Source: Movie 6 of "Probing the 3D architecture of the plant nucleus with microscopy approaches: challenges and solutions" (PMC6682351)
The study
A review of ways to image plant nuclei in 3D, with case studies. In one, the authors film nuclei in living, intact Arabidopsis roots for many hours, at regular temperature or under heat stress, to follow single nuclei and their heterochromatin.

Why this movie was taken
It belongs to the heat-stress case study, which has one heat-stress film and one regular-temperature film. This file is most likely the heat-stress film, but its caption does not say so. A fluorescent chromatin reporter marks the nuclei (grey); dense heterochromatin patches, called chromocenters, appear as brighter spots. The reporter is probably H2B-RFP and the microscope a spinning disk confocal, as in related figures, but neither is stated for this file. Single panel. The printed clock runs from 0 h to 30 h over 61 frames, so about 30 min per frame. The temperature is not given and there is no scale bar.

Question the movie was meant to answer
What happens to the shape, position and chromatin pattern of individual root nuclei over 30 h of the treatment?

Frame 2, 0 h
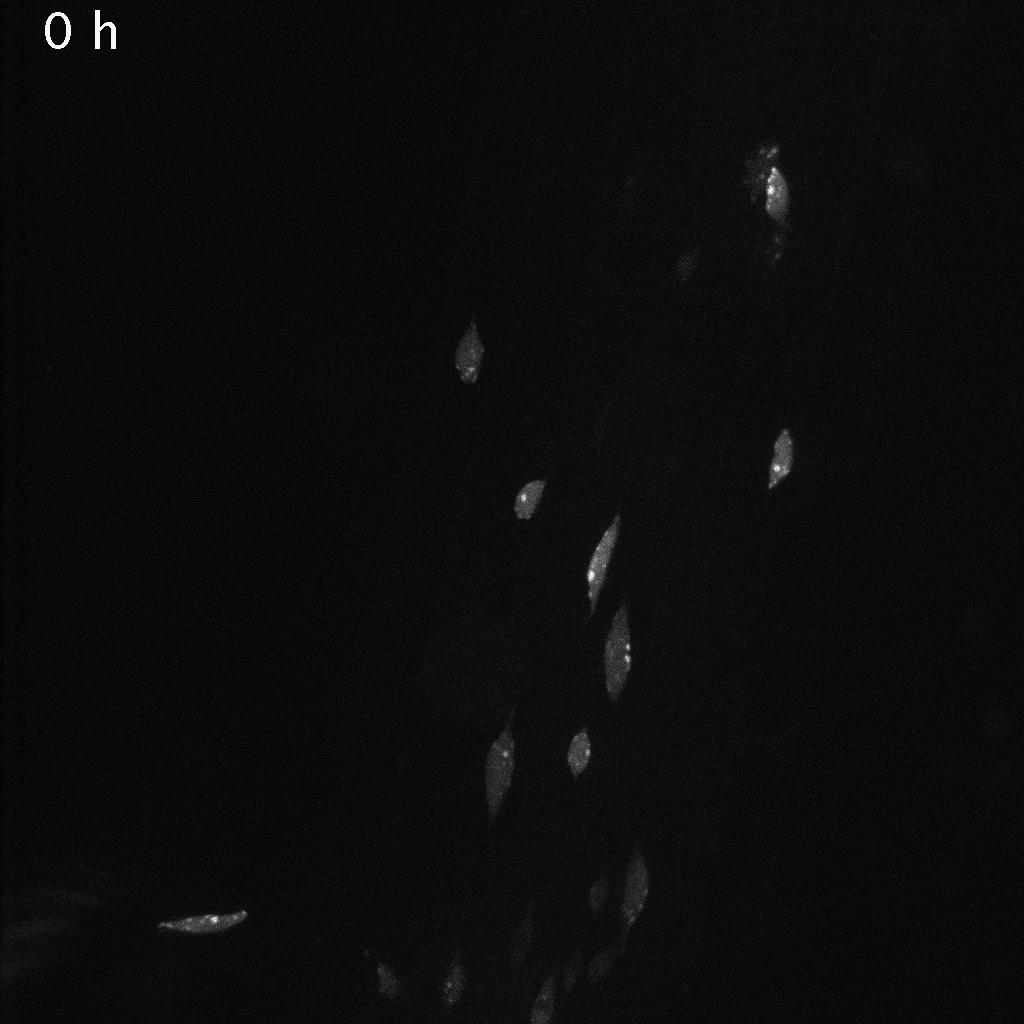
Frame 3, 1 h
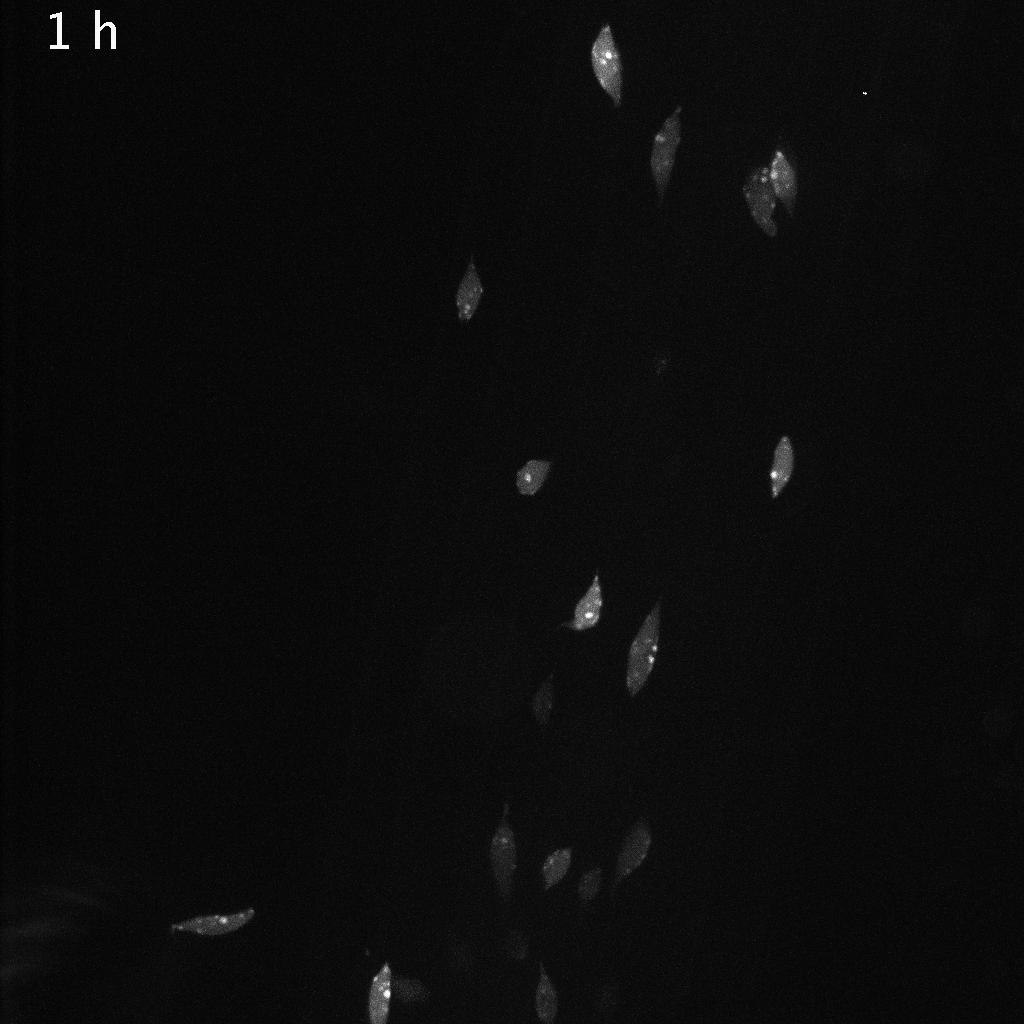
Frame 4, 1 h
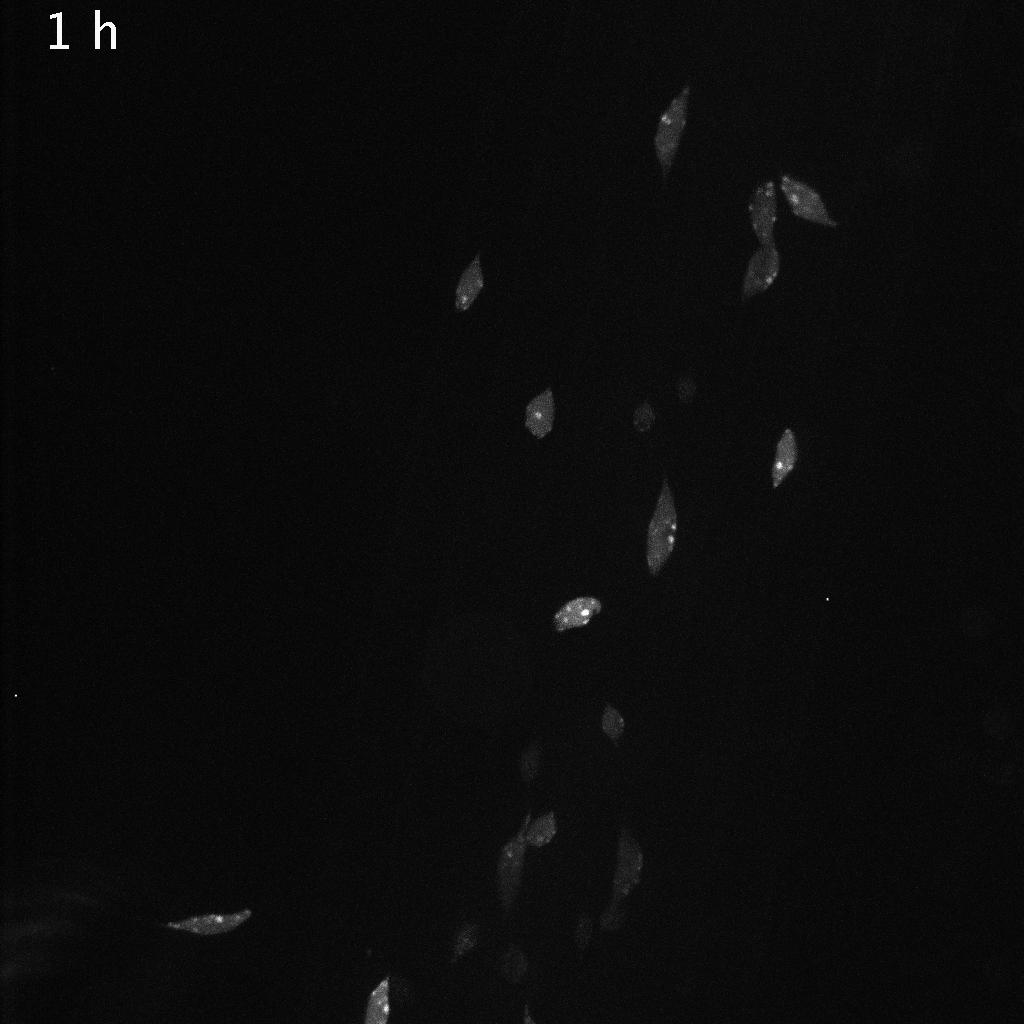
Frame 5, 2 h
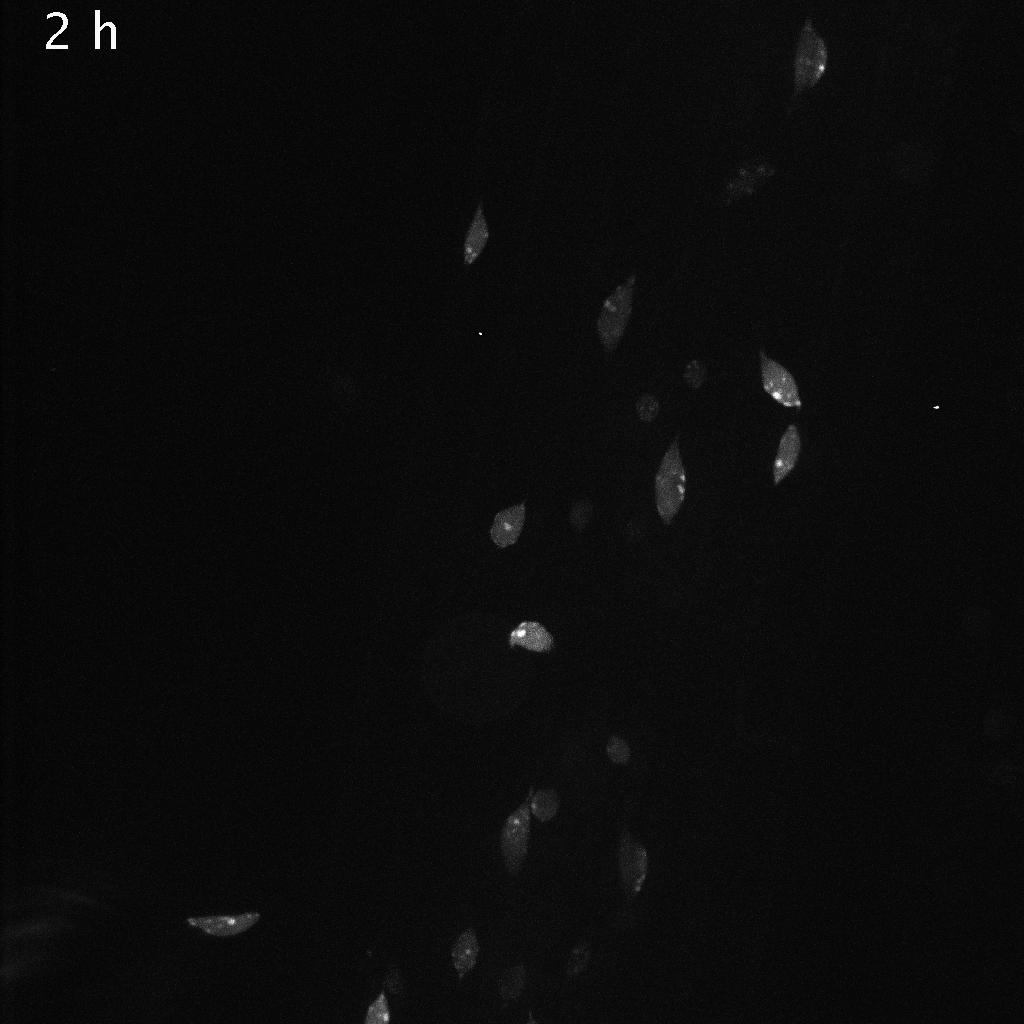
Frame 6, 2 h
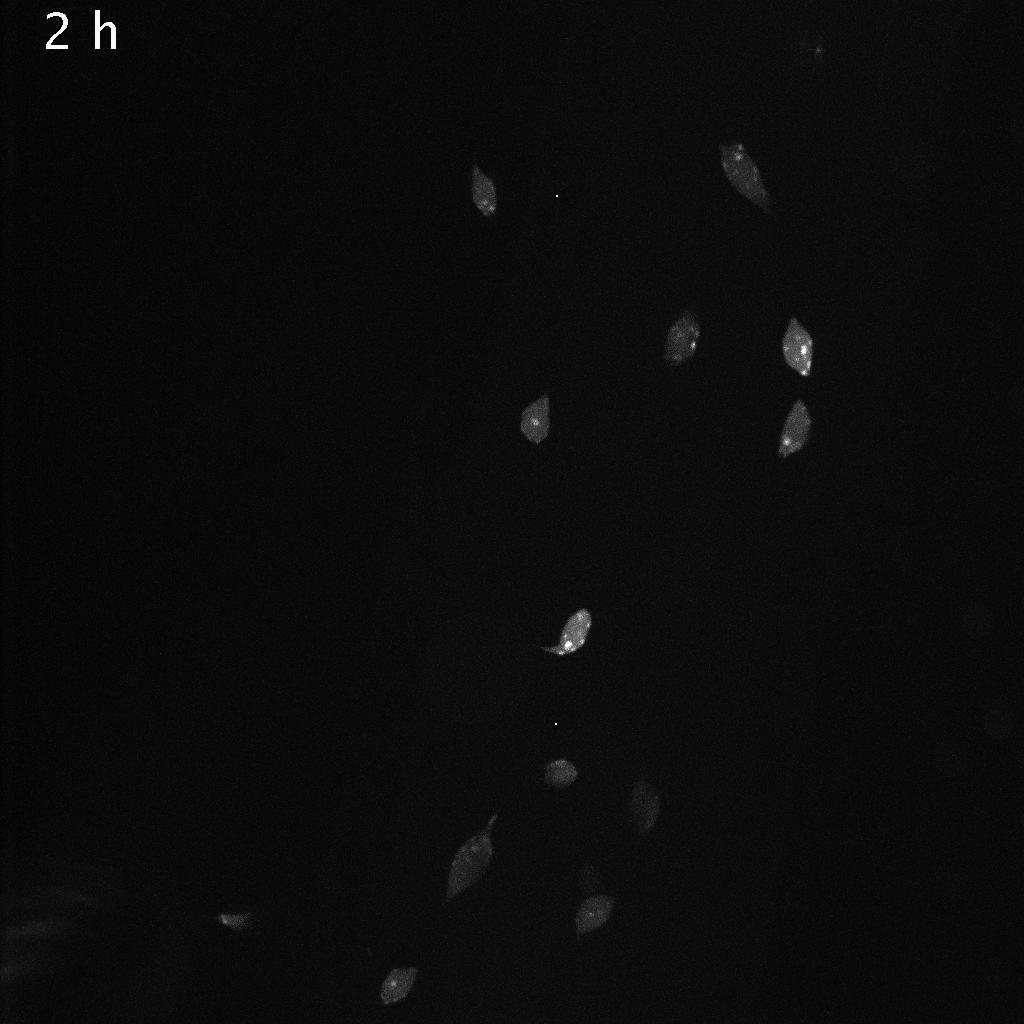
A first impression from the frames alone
Two nuclei switch from axial runs to long-lasting crosswise shuttling. Each bright nucleus first travels along the root, then stays in a narrow axial band while swinging sideways by about one nuclear length: the central one from about 2 to 21 h, the upper-right one from about 3 to 13 h before it resumes an axial run. Nuclei beside them keep making long axial runs. The profile is round near the limits of the swing and tailed between them, which fits circling just under the cell wall. A switch between axial and circumferential paths implies two track arrangements in one cell, or an axial barrier such as a cytoplasmic strand. I did not find it explained in the background.

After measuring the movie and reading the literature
A nucleus circles inside a heat-stressed root cell
In one heat-stressed Arabidopsis root, 3 of 18 tracked nuclei moved crosswise instead of along their cell for hours, and one of them probably circled just inside the cell wall, passing both the near and the far side.

Stated first: depth is not in these projections, so circling is inferred; and the one depth-like test passed for one nucleus, failed for another and was not specific in controls.

In root cells kept at ambient temperature, nuclei are long spindles that travel along the cell; only 3 of 393 elongated detections in the mock film lie crosswise. In the heat film nuclei round up and slow, as the authors report. On the way, 3 of 18 tracked nuclei spend hours moving across the cell. The central one starts with axial moves, then swings 58 px across a narrow, drifting band for about 19 h and stops. The upper-right one does so for about 9 h, makes an oblique run and parks. A third swings late in the film. Neighbours made axial runs meanwhile, chiefly in the first half. Two of 8 mock tracks also met the movement criterion, probably through linking errors.

Sliding or circling? In all three nuclei the crosswise width shrinks towards the limits of the swing. In the first two it follows position, not speed, and in the central one the axial height barely changes. That is a spindle seen broadside, then end-on. Three mainly axial tracks show no such fall, and a fourth nucleus that often lies crosswise shows the opposite. The central swing plus nuclear thickness fills the space between the cell walls, with no visible cross-wall. In its 20 mid-swing frames the brightest chromocenter is right in 13 and mirrored left in 7, and all 7 are dimmer than all 13, robust to cut-offs, detrending and circular shifts. Near and far passes explain this. But an axially moving nucleus also linked brightness to chromocenter side (rho 0.56), so a spinning nucleus remains possible. Frames 33-37 read as one lap, 29-33 as an out-and-back; 30 min sampling leaves direction open.

For the upper-right nucleus the brightness test fails (p 0.30) and a cell end could fix its height, so circling there is little better than even.

So the crosswise switch is seen; circling is probable for one nucleus; heat as cause, actin, two track systems and an axial barrier are untested. The nearest paper I opened describes separable downward and lateral nuclear moves in hair precursors; circular actin bundles exist in root epidermis. I found no report of repeated nuclear circling under heat, in open papers only. The original z-stacks would decide it.

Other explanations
1. Flat side-to-side sliding at constant depth, rounding at stops (C about 10%, U about 30%). For: C is round during a dwell (frames 25-28). Against: area falls without added height; width is not tied to speed.
2. Spinning about its own root-parallel axis while sliding flat (C about 10%). It gives the mirrored chromocenters, and the track 1 control shows brightness can vary with the face seen. It does not by itself give end-on views only at the limits.
3. Hidden axial runs between frames: brief ones cannot be excluded; 39 C samples in a slowly drifting band make regular ones unlikely.
4. Confinement by a cell end: disfavoured for C (earlier at y 561 and 695; no visible cross-wall). Not excluded for U.
5. In-and-out movement at a root-hair base: a few percent for C, since both ends of the swing look alike.
6. General heat slowing in which long axial travel fails first: compatible with circling, untested.
7. Tail marks travel direction: not supported (rho 0.00 with velocity; -0.33, p 0.05, with position).

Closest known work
Nearest: PMC13596882 (passages read): in root-hair precursor cells nuclei shift inward, then down, then laterally, the last two on different actin isoforms. Same: axial and lateral nuclear moves are separable. Differs: one-way, developmental, no heat, no repeated circling. PMC3953408 (passages read): circular F-actin bundles in Arabidopsis root epidermal cells and hairs; a possible track, but shown for mitochondria in hairs, not nuclei. PMC3982112 (review, passages read): actin and myosin XI-i in nuclear movement (Tamura 2013 cited, original not opened), cold-induced repositioning; no circling in the passages returned. PMC6682351 (source, opened): rounding and slowing only. PMC12223709 (abstract opening only): long mild heat suppresses root-hair initiation. Left as new: an hours-long crosswise phase, probably circling, in 3 of 18 tracked nuclei of one heated root.

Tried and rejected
First tracker for C locked onto a neighbour, replaced. Mean-intensity change at the swing limits: none. Tail direction: no link with motion. Brightness against x: not significant for C (p 0.09), strong for U (rho 0.71), suggesting a tilted cell or depth gradient. Near/far split: failed for U. Control for that split: also positive in track 1 and weakly opposite in nucleus 0; not significant in track 8. Foreshortening controls: no fall in width in tracks 1, 5, 9 (rho 0.20-0.25), opposite sign in track 14, a nucleus that often lies crosswise (rho +0.82), so lying crosswise is not enough to show circling. Reference nucleus differed slightly in the opposite direction to C (p 0.045). U's wall spacing was ambiguous. Mock tracks link poorly; two met the bout criterion.

